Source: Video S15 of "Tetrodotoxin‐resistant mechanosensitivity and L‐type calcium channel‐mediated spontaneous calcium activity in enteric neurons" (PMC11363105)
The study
The authors image calcium in the enteric nervous system (ENS) of embryonic, newborn and adult mouse gut, and test how drugs and mechanical stimulation affect it. The mice (Ht-PA::Cre x floxed GCaMP6f) express the calcium sensor GCaMP6f in neural crest-derived cells (neurons, glia, progenitors); in some animals smooth muscle can express it too.

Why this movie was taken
It tests nicardipine (10 µM), an L-type calcium channel blocker, on adult colon ex vivo, following similar tests in fetal gut. Greyscale is GCaMP6f fluorescence, brighter when calcium rises. A nylon thread in the lumen holds the gut gently against the dish bottom to limit movement. Spinning disk confocal, x10 objective, methods rate 2 frames per s. One panel, labelled "Before nicardipine" at the start and "After 15 min in nicardipine" at the end. The printed clock reads 0.0 sec in the first frame and 124.5 sec in the last; with 500 frames it probably restarts for the second recording (inferred). Scale bar 100 µm.

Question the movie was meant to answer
What spontaneous calcium activity is seen in the adult colon ENS before and after nicardipine, and does it differ?

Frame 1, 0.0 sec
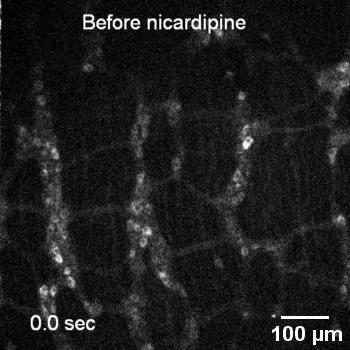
This is the enteric nervous system in the wall of an adult colon, most likely the myenteric plexus between the two muscle layers. Its neurons and glia, both neural crest-derived, are packed into elongated ganglia, seen here as roughly parallel strips, which thin fibre bundles link across the gaps. Many cell bodies appear as rings, as expected if GCaMP6f fills the cytoplasm but is largely excluded from the nucleus.

In mouse colon, spontaneous calcium transients in cholinergic myenteric neurons depend largely on synaptic drive: blocking the N- and P/Q-type channels that release transmitter cuts their frequency by about 63%, and nicotinic block also lowers it, whereas L-type channels are thought to be prominent in the cell bodies (PMC8365335). Glia raise calcium mainly by releasing it from internal stores. Smooth muscle depends on L-type channels to contract, and its contractions can in turn excite stretch-sensitive neurons. Nicardipine therefore asks whether spontaneous ENS activity needs L-type channels, either in the neurons themselves or indirectly through muscle movement.

Before the drug, most ganglion cells are dim, while scattered single cells are much brighter, notably one high in the third ganglion and several low in the first and second. These may have raised calcium, or simply more sensor or better focus; one frame cannot separate these. The spaces between ganglia are dark, so no strong muscle signal is evident.

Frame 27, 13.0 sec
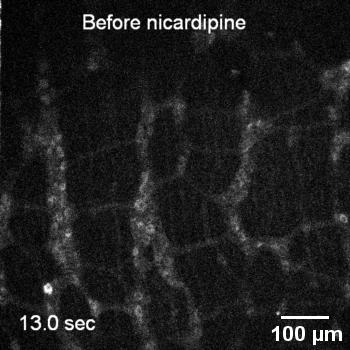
Single ganglion cells are raising and clearing calcium independently, so the adult plexus is spontaneously active before nicardipine. The brightest cell in the third ganglion loses about half its signal over 5 s and settles by about 7 s, which favours a calcium rise that is ending over high sensor content, while a cell just above it flashes once at 1 s. Cells low in the first ganglion also fade over the first few seconds. Meanwhile, another cell there brightens from about 3 to 9 s, and one near the far-right junction peaks around 8.5 s, then declines. On the strand below the third ganglion, one cell flares at 11.5 s and is half gone within a second. In the lower-left pair, one cell strengthens and stays bright while its neighbour peaks at 4 s and then fades.

The rounded, ringed bodies suggest neurons, though glia are not excluded. Isolated GCaMP6f transients in colonic neurons halve in about 0.5 s (PMC8365335), so the brief flare fits one spike or a short burst, while the longer rises probably reflect repeated firing or slow calcium clearance. No wave or shared flash links the ganglia.

The wall also drifts by roughly 10 µm, probably from residual muscle movement or relaxation, so small brightness changes could partly be focus.

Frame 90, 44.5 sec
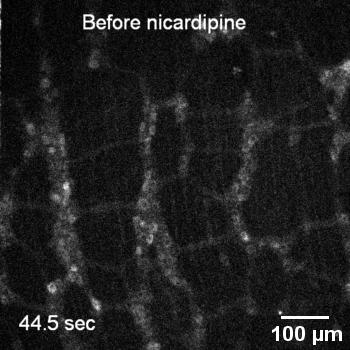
The plexus moves from isolated cells to a burst in the lower first ganglion. After near silence at 13 to 19 s, four or five of the six cells followed there and in the lower-left cluster become active together from about 21 to 32 s, in two surges peaking near 22 and 29 s. Cells at the far-left edge and a cell high in the second ganglion, raised from 19 to 24 s, join the first surge. Low in the third ganglion, one strand cell flares at 18 s and another, about 35 µm further along, at 23.5 and 26 s. Two cells high in that ganglion follow, peaking near 31 s. After 33 s the lower first ganglion is quiet, while cells in its middle brighten towards 44.5 s.

Recruitment within a few seconds across ganglia suggests shared synaptic drive or local stretch, with chance less likely within the first ganglion. The far-right junction cell fires again near 28 s, and an upper far-right ganglion cell flashes repeatedly, so some cells follow their own timing.

The steady lower-left cell declines slowly, suggesting sustained calcium or slow clearance, while an elongated cell just below it joins the burst; its former partner brightens only weakly near 22 s. The gaps between ganglia show no muscle flash.

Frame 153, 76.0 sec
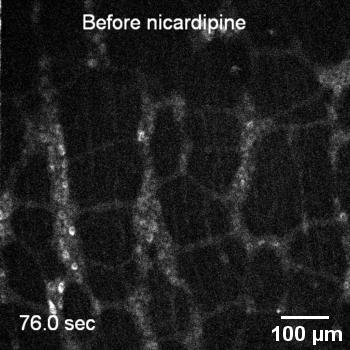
The lower first ganglion recharges into a second, stronger burst, still before the drug. It stays largely quiet until about 66 s while other cells take turns: the spindle-shaped cell on the strand below it is brightest from about 45 to 52 s and then fades, a cell high in the second ganglion is raised at 49 to 52 s, the strand cell below the third ganglion flares at 60.5 s, and an upper far-right ganglion cell is bright almost continuously from 50 to 65 s. From about 67 s the lower-left cluster and the lower first ganglion come on together, and by 70 s all six cells followed there are active, with the same second-ganglion cell and cells high in the first and third ganglia. By 76 s the cell at the first ganglion's base has faded and another about 25 µm away is bright, so cells alternate within the burst.

This burst begins about 47 s after the first one and recruits many of the same cells, which makes a shared circuit much more plausible than chance, though two bursts do not establish a rhythm. The wall moves by less than 1 µm from 65 to 76 s, so focus shift or a local contraction is an unlikely cause. The steady lower-left cell stays low and level while its neighbour lights up strongly, so their calcium is controlled separately. The gaps show no muscle flash.

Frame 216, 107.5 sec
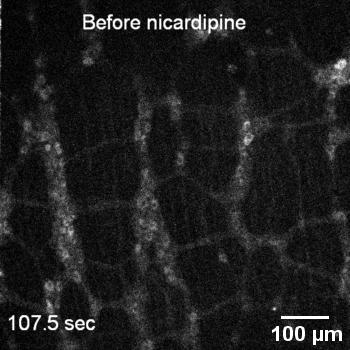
The lower first ganglion ends its second burst and, within seconds, produces a third, still before nicardipine. Its cells fall silent one by one by about 84 s and stay quiet until 87 s. From about 89 to 100 s the same cells come on again, including the repeatedly active one, the base cell and the lower-left neighbour, with five or six of the six followed active together at times. By 101.5 s they are dim. Bursts therefore began near 20, 67 and 89 s, so the same local group is re-excited at irregular intervals.

The third ganglion keeps different timing. One cell high in it is bright from about 79 to 90 s, its upper neighbour flashes repeatedly from 78 to 98 s, and both are bright at 107.5 s. The strand cell below flares at 82 s. A cell in the small ganglion above the first two rises at about 77 s and remains raised. In the upper far-right ganglion, one cell is bright from about 99 to 106 s and a second joins at 104 s, after roughly ten quiet seconds.

This combination argues against one plexus-wide pacemaker and favours local circuits that fire as groups. The wall moves by only about 2 µm here, so stretch is possible but not evident. The steady lower-left cell partly recovers late. No muscle flash accompanies these events.

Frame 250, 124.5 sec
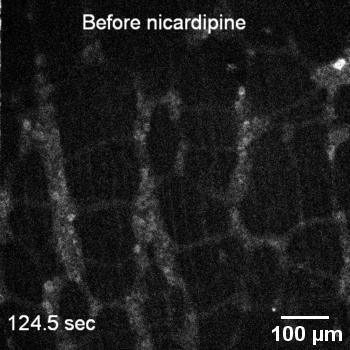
The plexus ends its drug-free baseline with recurring single-cell calcium transients rather than another burst. Of the adjacent pair in the third ganglion, the upper cell flashes at 108.5, 112.5 and 122.5 s, each flash mostly gone in about 2 s, which suggests brief bursts of firing. Its partner stays raised until about 116 s and is low by 121 s, so neighbours that were active together follow separate courses. The cell at that ganglion's tip flickers from frame to frame around a raised level, which fits frequent firing better than slow clearance.

Along the far-right chain, the lower junction cell and a ringed cell about 130 µm away both rise within a second of 117 s and are bright at 119 s. The upper ganglion, quiet since about 111 s, flashes at 120.5, 123.5 and 124.5 s. This could reflect shared input relayed between ganglia, but that upper cell has flashed often before, so chance remains possible.

The lower first ganglion stays mostly quiet about 24 s after its last burst ended. With bursts that began near 20, 67 and 89 s, the group repeats but has no fixed period. The gaps still show no muscle flash. Nicardipine should therefore be judged against local bursts set in largely asynchronous activity.

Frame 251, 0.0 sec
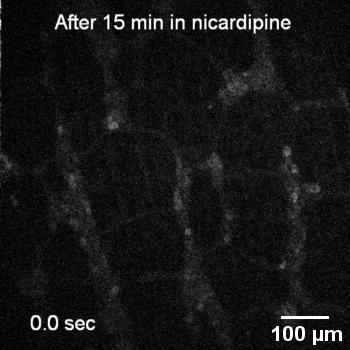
After 15 minutes in nicardipine, most plexus cells sit at low GCaMP6f signal, but a single frame cannot show whether they still fire. The same ganglia are recognisable, displaced by roughly 150 µm, probably because the muscle relaxed or the gut moved during drug addition. The ringed cell at the third ganglion's tip, raised at the end of baseline, is again among the brighter cells, so it may hold high calcium or simply more sensor. A few cells along that ganglion, and in a ganglion above the first two, also stand out.

The ganglia look dimmer overall, which could mean lower resting calcium, but bleaching or a changed focal plane would look the same. The loss is uneven, slight high in the second ganglion but more than half lower down it, so focus or depth probably contributes. The lower-left cluster and far-right chain, both active before, have left the field, and the burst-prone lower first ganglion lies dim at its edge, so their absence is not drug silencing.

If N- and P/Q-type channels mainly support transmitter release and L-type channels help fill cell bodies with calcium, some firing should persist with smaller signals, while muscle-driven movement falls.

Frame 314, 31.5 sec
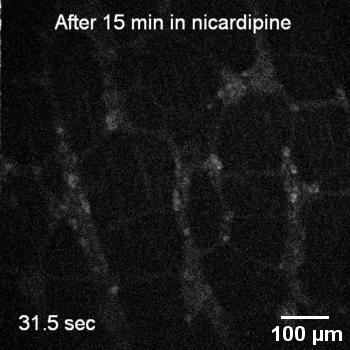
With L-type channels blocked, the plexus is much quieter but not silent. The clearest event is in the ganglion above the first two: a ringed cell, still bright at 0 s, dips by 3 s, rises again to a peak at about 8.5 s and declines by 15 s. That slow time course suggests repeated firing or store release. On the strand below the third ganglion, a second cell gives brief transients at 4, 13 and 29.5 s, each more than doubling its resting signal and half gone within about a second. Their speed suggests a neuron firing, and their place along the strand suggests the same site that flared before the drug.

A cell on the lower flank of the third ganglion flickers from frame to frame without a lasting change, as do the tip cell and a cell just below the cross-strand on the first ganglion, which also rises modestly by 30 s. Most other ganglion cells hold a steady, low signal, with no burst in any ganglion.

The wall shifts by only a few micrometres, as expected if nicardipine relaxes muscle. Less stretch could remove a drive to the neurons, or their own L-type channels may matter. Bleaching and focus could dim cells, and the lost active regions and this short window could also exaggerate the difference.

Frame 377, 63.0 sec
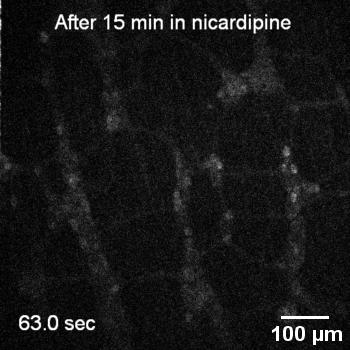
Some plexus cells keep producing brief calcium transients with L-type channels blocked, and two neighbours on the strand below the third ganglion are now both active. The lower one fires at 42 s, the upper one, about 28 µm away, follows at 43.5 s, and the lower one fires again alone at 48.5 s. Each transient at least roughly doubles to triples the cell's signal and is half gone within about a second, a fast rise and decay that favour neuronal firing. The pair occupies the same stretch of strand as two cells that flared before the drug, so they are probably the same neurons. The 1.5 s delay could be shared input or chance, and is slow for a single fast synapse.

From about 60.5 s a small cell beyond the upper end of the first ganglion lights up far more slowly, reaching high signal by 63 s, which could be sustained firing, store release or a glial signal. The flank cell of the third ganglion keeps flickering. The first ganglion's cell below the cross-strand stays modestly raised to about 45 s and then dims, within what small focus changes could explain.

Activity remains sparse, without a burst in any ganglion. Calcium entry through non-L-type channels probably supports the fast transients.

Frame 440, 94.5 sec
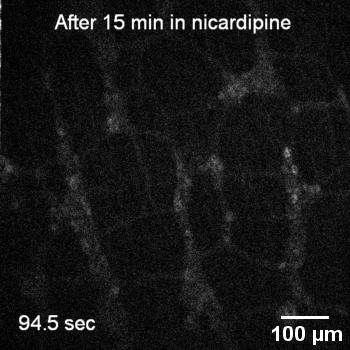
The adult plexus keeps producing sparse, single-cell calcium transients with L-type channels blocked, and the strand cells below the third ganglion repeat. The upper one fires at 63.5 s without its neighbour, and the lower one fires at 73 s without the upper one. Firing alone as well as close together, they show no fixed order, so neither reliably drives the other. The lower cell has now fired six times at irregular intervals of about 6 to 25 s, as expected of a neuron with its own or varying input.

The small cell above the first ganglion peaks at about 64 to 65 s and is dark again by 72 s, so its roughly 10 s rise was a slow transient. Its duration suggests sustained firing, store release or a glial signal.

The flank cell of the third ganglion flickers throughout with no sustained change, so its bright and dim moments give no evidence of a sequence with the strand cells. The first ganglion's cell below the cross-strand also varies from frame to frame around a nearly constant level, which could be small calcium events or tiny focus changes. Most other cells hold steady, with no burst. Neuronal firing with non-L-type entry probably persists, although store release or glia could contribute.

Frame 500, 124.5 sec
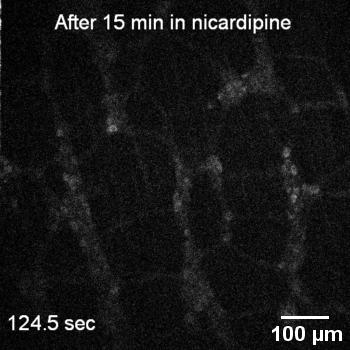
The plexus ends the recording still producing isolated single-cell calcium transients with L-type channels blocked. The strand pair below the third ganglion fires again, the lower cell at 105 s and the upper at 108.5 s. The pair has made at least ten clear transients in this recording, so at least these probable neurons fire about as often as the two cells flaring in the same place before the drug. Their varying delays, and many solo events, leave shared input as likely as chance.

The ringed, neuron-like cell at the lower end of the ganglion above the first two rises from about 118.5 s, peaks near 122.5 s and is still bright at 124.5 s, repeating the slow activation it showed early in this recording. A cell in the upper first ganglion climbs from about 115 s to the end, and another on its flank flickers around a slightly raised level from about 110 to 120 s. These slower rises suggest repeated firing, although store release or glia are possible.

Overall, spontaneous activity persists in nicardipine in a few cells, while most cells are steady and no multi-cell burst appears. Lost active regions, bleaching, focus and no washout prevent attributing that reduction to L-type block alone.

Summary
The adult colon plexus consists of ganglia of neural crest-derived cells linked by fibre bundles. In mouse colon, spontaneous neuronal transients depend largely on synaptic input: blocking N- and P/Q-type channels, which release transmitter, cuts their frequency, while L-type channels are thought to be prominent in cell bodies (PMC8365335). Stretch can also excite neurons, while L-type channels drive muscle contraction.

Before nicardipine, many neuron-like cells raised and cleared calcium on their own schedules. A group in the lower first ganglion and lower-left cluster also burst together at about 21 to 32, 67 to 84 and 89 to 100 s, joined in the first two by a cell in the second ganglion. The wall drifted by several micrometres, mostly early, and moved by less than 1 µm as the second burst began. No muscle flash appeared between ganglia.

After 15 minutes in nicardipine, the ganglia were dimmer and displaced. Two strand cells below the third ganglion still gave at least ten brief transients, from 4 to 108.5 s. A cell in a ganglion above the first two rose slowly at about 8.5 s and again near 122.5 s, and a small cell did so at 61 to 71 s. No multi-cell burst was seen. Persistent firing with non-L-type calcium entry is likely, but store release or glial signals remain possible, especially for the slow rises.

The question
The movie answers this partly. It clearly shows spontaneous activity before the drug, both single cells and local bursts, for example at 70 to 76 s. It also shows that some activity persists with nicardipine present: the strand cells fire at 42 and 43.5 s, and another cell is bright at 124.5 s. L-type channels are therefore not required for all ENS activity here.

Whether activity differs is less clear. Within tissue visible in both recordings, about nine of 120 sites at a time were more than 50% above their own resting signal before the drug, against fewer than one of 95 in nicardipine. Scaling to resting signal means simple bleaching should not explain all of this, but defocus and weaker signal could. The strand pair kept a similar rate, at least seven transients before and ten after, with somewhat smaller relative peaks, so the fall is not uniform. In the companion fetal duodenum movie, nearly all point-like flicker disappears in nicardipine, so the adult colon may be less dependent on L-type channels, though the tissues and preparations differ. With one preparation, a moved field and no vehicle control or washout, a drug effect is unproven.

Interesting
First, the same local group burst three times before nicardipine, at irregular intervals of about 47 and 22 s, but not during it. Synaptic drive is the likeliest cause, since the wall was almost still when the second burst began; weak stretch is not excluded. Confidence is moderate for shared drive, but low that nicardipine stopped it, because those cells lay at the dim edge of the field afterwards. Longer recordings of the same cells with vehicle controls, adding hexamethonium or tetrodotoxin, would test this.

Second, the strand pair kept firing in nicardipine while most cells went steady. These neurons may rely on other calcium channels, or may simply have stayed in focus. Confidence is moderate that they are the same two cells, from their position along the strand. They fired close together at 42 to 43.5 s and 105 to 108.5 s but mostly alone, so relay between them is unsupported. Adding an N- and P/Q-type blocker or tetrodotoxin, then staining the cells, would help.

Third, calcium events came in two speeds: about a second in the strand cells, and roughly ten seconds or more in others such as the steady lower-left cell. They could differ in firing, calcium clearance or cell type, including glia. Confidence is moderate. Faster imaging with tetrodotoxin, followed by neuronal and glial staining of the same cells, would help.

